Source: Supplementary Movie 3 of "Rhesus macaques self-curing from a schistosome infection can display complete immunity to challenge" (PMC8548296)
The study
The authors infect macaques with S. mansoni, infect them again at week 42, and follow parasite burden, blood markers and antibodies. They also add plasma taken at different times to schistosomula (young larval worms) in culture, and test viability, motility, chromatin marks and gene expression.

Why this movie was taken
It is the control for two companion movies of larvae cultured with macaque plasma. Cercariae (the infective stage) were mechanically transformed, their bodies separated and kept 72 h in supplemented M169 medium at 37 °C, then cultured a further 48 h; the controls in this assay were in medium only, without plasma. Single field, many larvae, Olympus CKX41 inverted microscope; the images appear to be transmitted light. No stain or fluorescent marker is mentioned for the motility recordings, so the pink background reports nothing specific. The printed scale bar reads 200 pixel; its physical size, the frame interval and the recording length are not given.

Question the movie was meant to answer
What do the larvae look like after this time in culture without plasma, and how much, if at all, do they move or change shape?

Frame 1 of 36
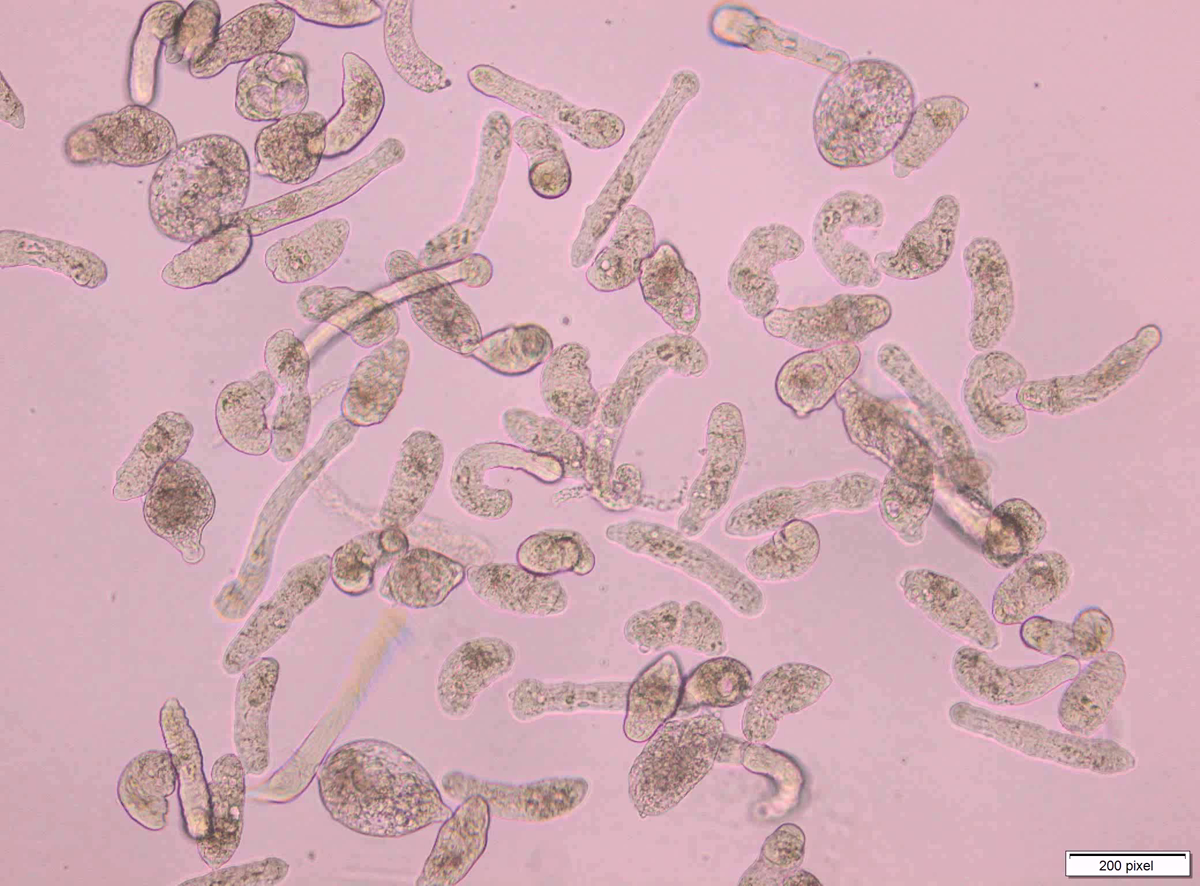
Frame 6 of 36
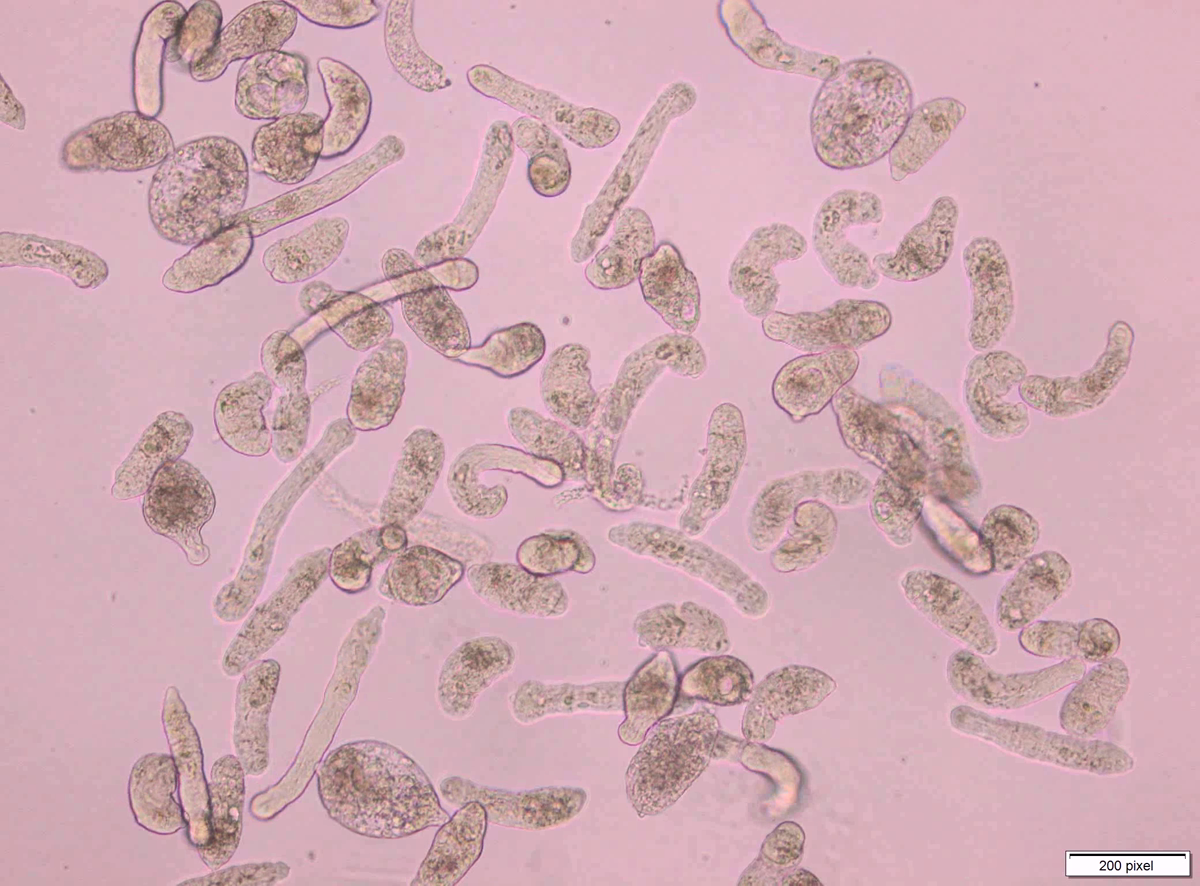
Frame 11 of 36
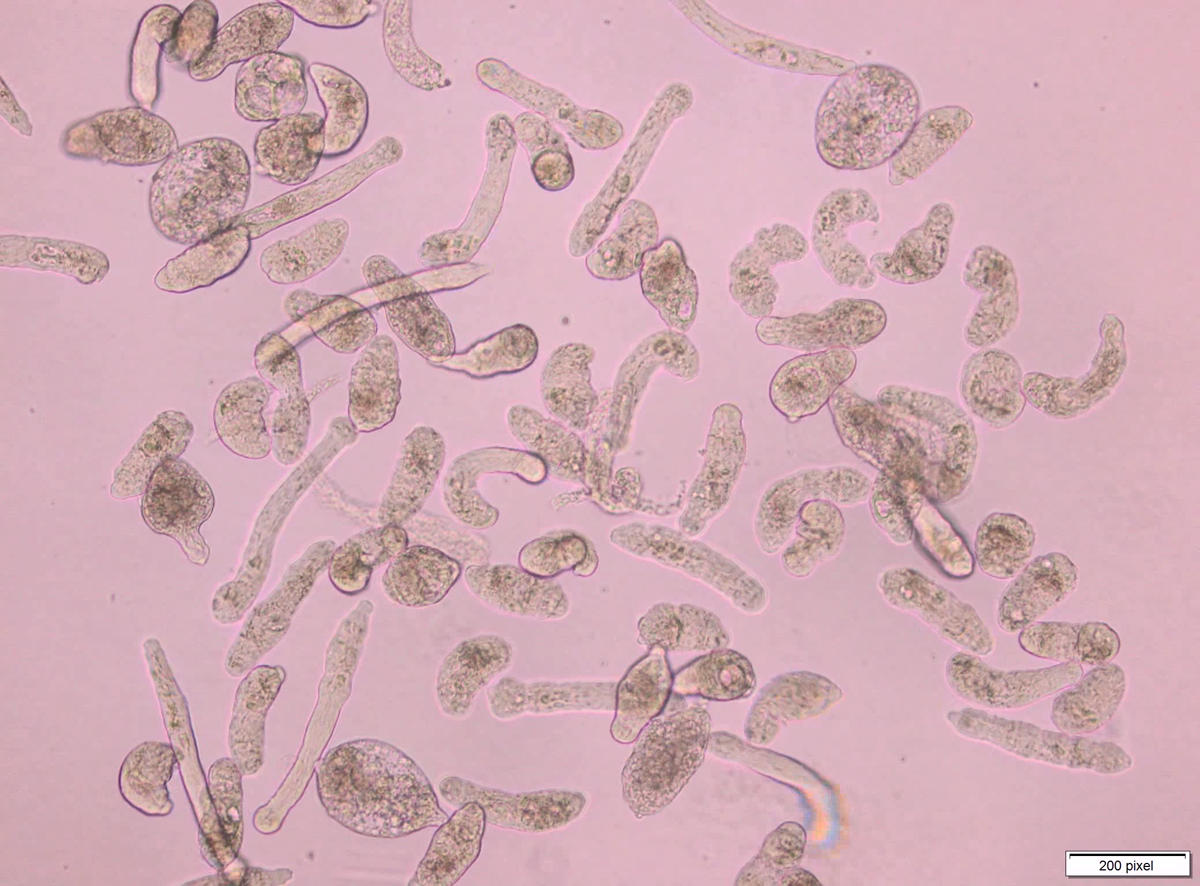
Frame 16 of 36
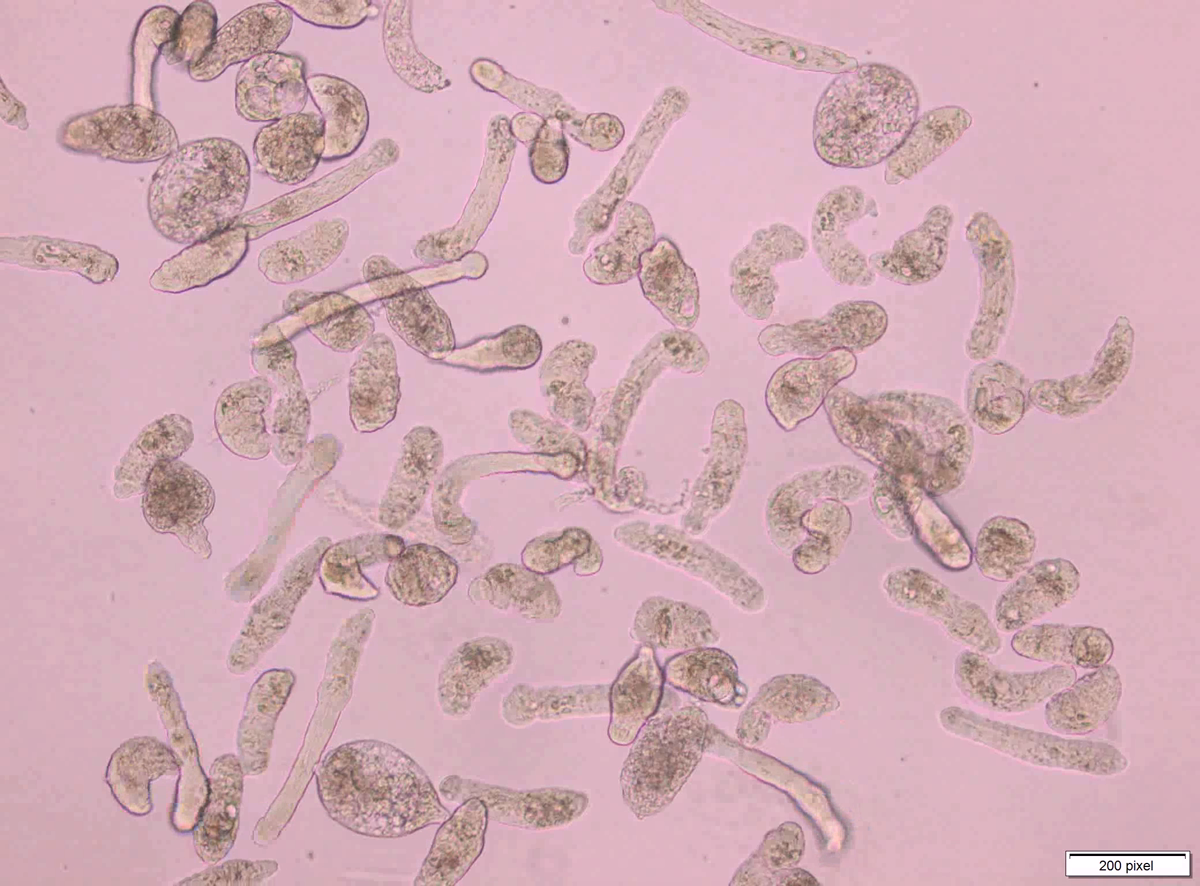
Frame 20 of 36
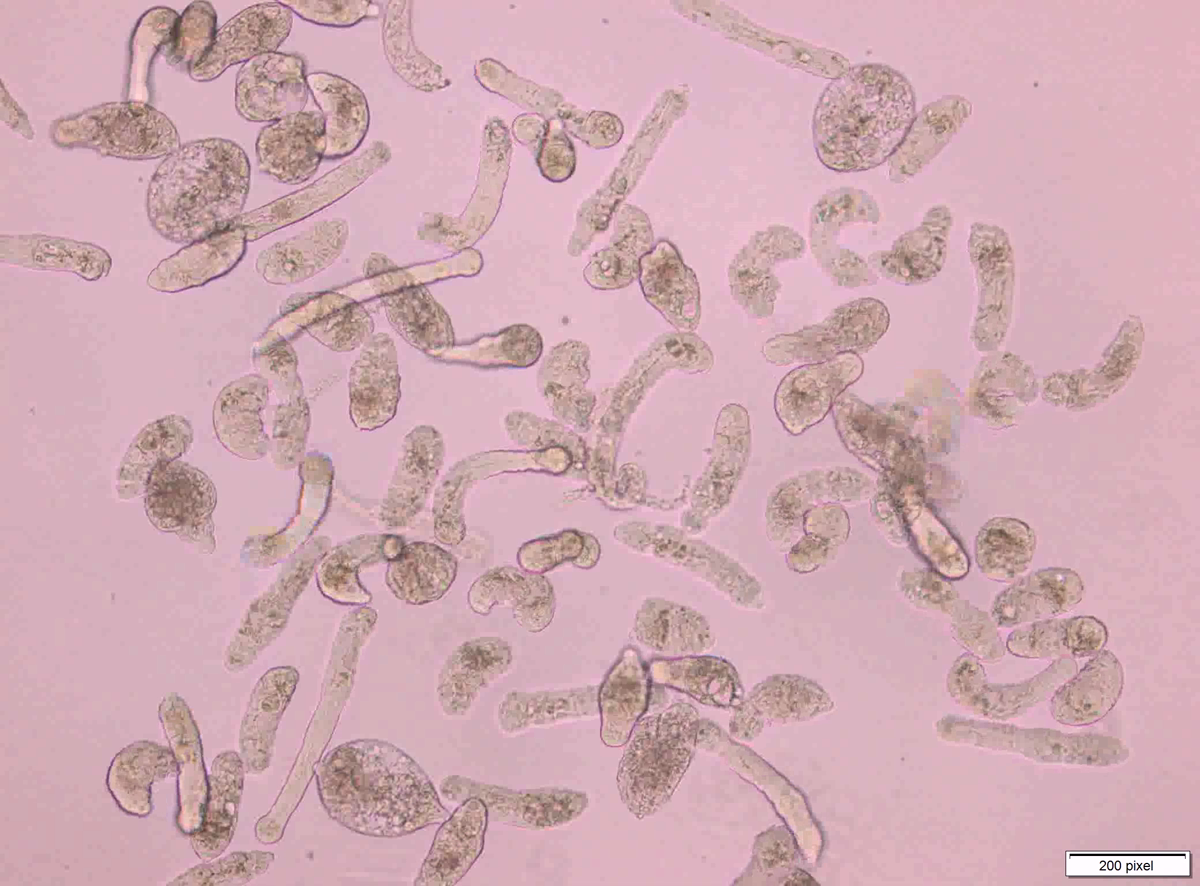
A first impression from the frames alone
Slender active processes may belong to swollen bodies that look inert. Seen: the knob-ended process beside the upper-right vacuolated body stretches past the field edge (frames 8-21), then retracts to a short knob on a narrow neck (24-26), then stretches again. At its shortest, the visible stub looks too small to be a whole larva and runs into the swollen body without a visible rear end. The bottom slender larva likewise seems to emerge from the coarse granular body, which turns and shifts. My notes treated each as two animals. Inference: either the rear of a separate larva lies hidden under or over a carcass, a living larva grips it, or this is one animal with a swollen, non-contracting region and a still-motile end. The last would mean that swelling does not equal death and that whole-body viability scoring could mislead. Overlap is the more ordinary explanation.

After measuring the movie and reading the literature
Two neighbouring larvae, not one half-swollen larva
A lively worm-like "arm" that seemed to grow out of a swollen, still larva is best read as a separate larva, because its own closed rear end can be seen against the swollen one in nearly every frame.

Limits first. The tests that would settle this (separating the pair, focusing through it, membrane or PI staining) cannot be run on a recording, and the animals never part. Two pairs were examined, in one field.

Many larvae touch in this control culture. The first reader asked whether two slender, active processes are the living ends of swollen bodies that look dead. The movement is real: the upper-right process stretches, shortens in frames 22-26 and stretches again. But its rear end is not missing. Of 29 distinct frames (7 of the 36 are near-duplicates), 27 show a closed rear outline, blunt when the larva is short and tapered over the rim of the swollen body when it is long; two are blurred. This was a by-eye, unblinded count. One free larva in Movie 2 changes its rear in the same way.

Size helps less than I first wrote. Wholly in view, in frame 8, the process is as large as a whole free larva under two thresholds. At its shortest it is so under one (3,950 px against 3,490-3,660 px in two free larvae) but not under a stricter one (2,600 px), which loses the pale neck.

One measurement favours a firmer link. In the swollen body's own frame the tip stays within about 5 px in 8 of 8 frames measured. The contact is held. A sticky contact between two larvae explains that, but it is untested. The swollen body keeps a steady outline and mostly moves as a rigid object, though four fits were poor (0.71-0.76), so slight deformation is possible.

The lower pair is weaker: the slender rear stands clear of the granular body in only about 3 of 29 distinct frames. Two animals is still the better reading.

Neither companion movie has a clear case. One spot in Movie 2, a pale bending part on a dark round body, is ambiguous. My earlier stillness control there is withdrawn because its discs included background.

The source paper describes nothing of this kind in the passages read. It measures ATP and, separately, PI/FDA; the untreated control image shows compact round green bodies among slender ones, too coarse to resolve joins. Published scoring already separates dead larvae from damaged ones that still move, and pipelines exclude or separate touching larvae.

Conclusion: ordinary contact between two larvae, about 96% for the upper pair and 88% for the lower. Whether the swollen larvae are alive cannot be told from this movie.

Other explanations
(a) One animal, part inert and part motile. For: the tip is held in place on the body (8 of 8 frames), joint displacement, small stub area under the stricter threshold. Against: closed outline of the process and separate outline of the swollen body (27 of 29); whole-larva size in frame 8. Probability 0.03 upper, 0.06 lower.
(b) Two larvae held together by a sticky contact (sub-case of two animals). For: tip held within about 5 px. Against: nothing seen; untested. About 0.5. Gripping by the oral sucker: the contact end looks like the rear, about 0.05.
(c) Lower pair only: rear hidden under the granular body (sub-case of two animals). For: granular outline crosses the junction and the rear is clear in only about 3 of 29. About 0.5.
(d) Compression or focus creating a false join: affects blocky and blurred frames (12-26, 32), but does not explain the boundary in clear frames.

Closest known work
Nearest: PMC2919390 (opened). Scores dead larvae (immotile, often granular) apart from damaged larvae (altered shape, granularity, blebbing, but still some motility). Same: abnormal form is not equated with death. Differs: no inert body with an active end.
PMC7752906 (opened): clear versus opaque/degenerate somules, the latter larger and rounder; treats touching and overlap as segmentation problems.
PMC3409125 (opened): excludes larvae that touch neighbours from motility scoring.
PMC8103320 (opened): score combining granularity, tegument and motility; serum-free larvae survive but halt at lung stage.
PMC6272620 (listing only): vacuoles and death after treatment.
Left as new: nothing that this movie establishes.

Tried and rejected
Template matching without rotation, replaced by a rigid fit. The companion-movie rigid-body control (0.98-1.00 for seven discs) is withdrawn as a fair comparison: plotted, most discs lie on body edges and include background. One temporal-SD box for the Movie 2 ball also fell on background, so those figures are not used. Skeleton length of the process not used (cut by the frame edge). A stricter mask lost the neck of the process and broke up many free larvae; reported because it goes against the size argument. First enlarged run failed, repeated as a check. Search for larvae attaching to dead ones: nothing relevant.

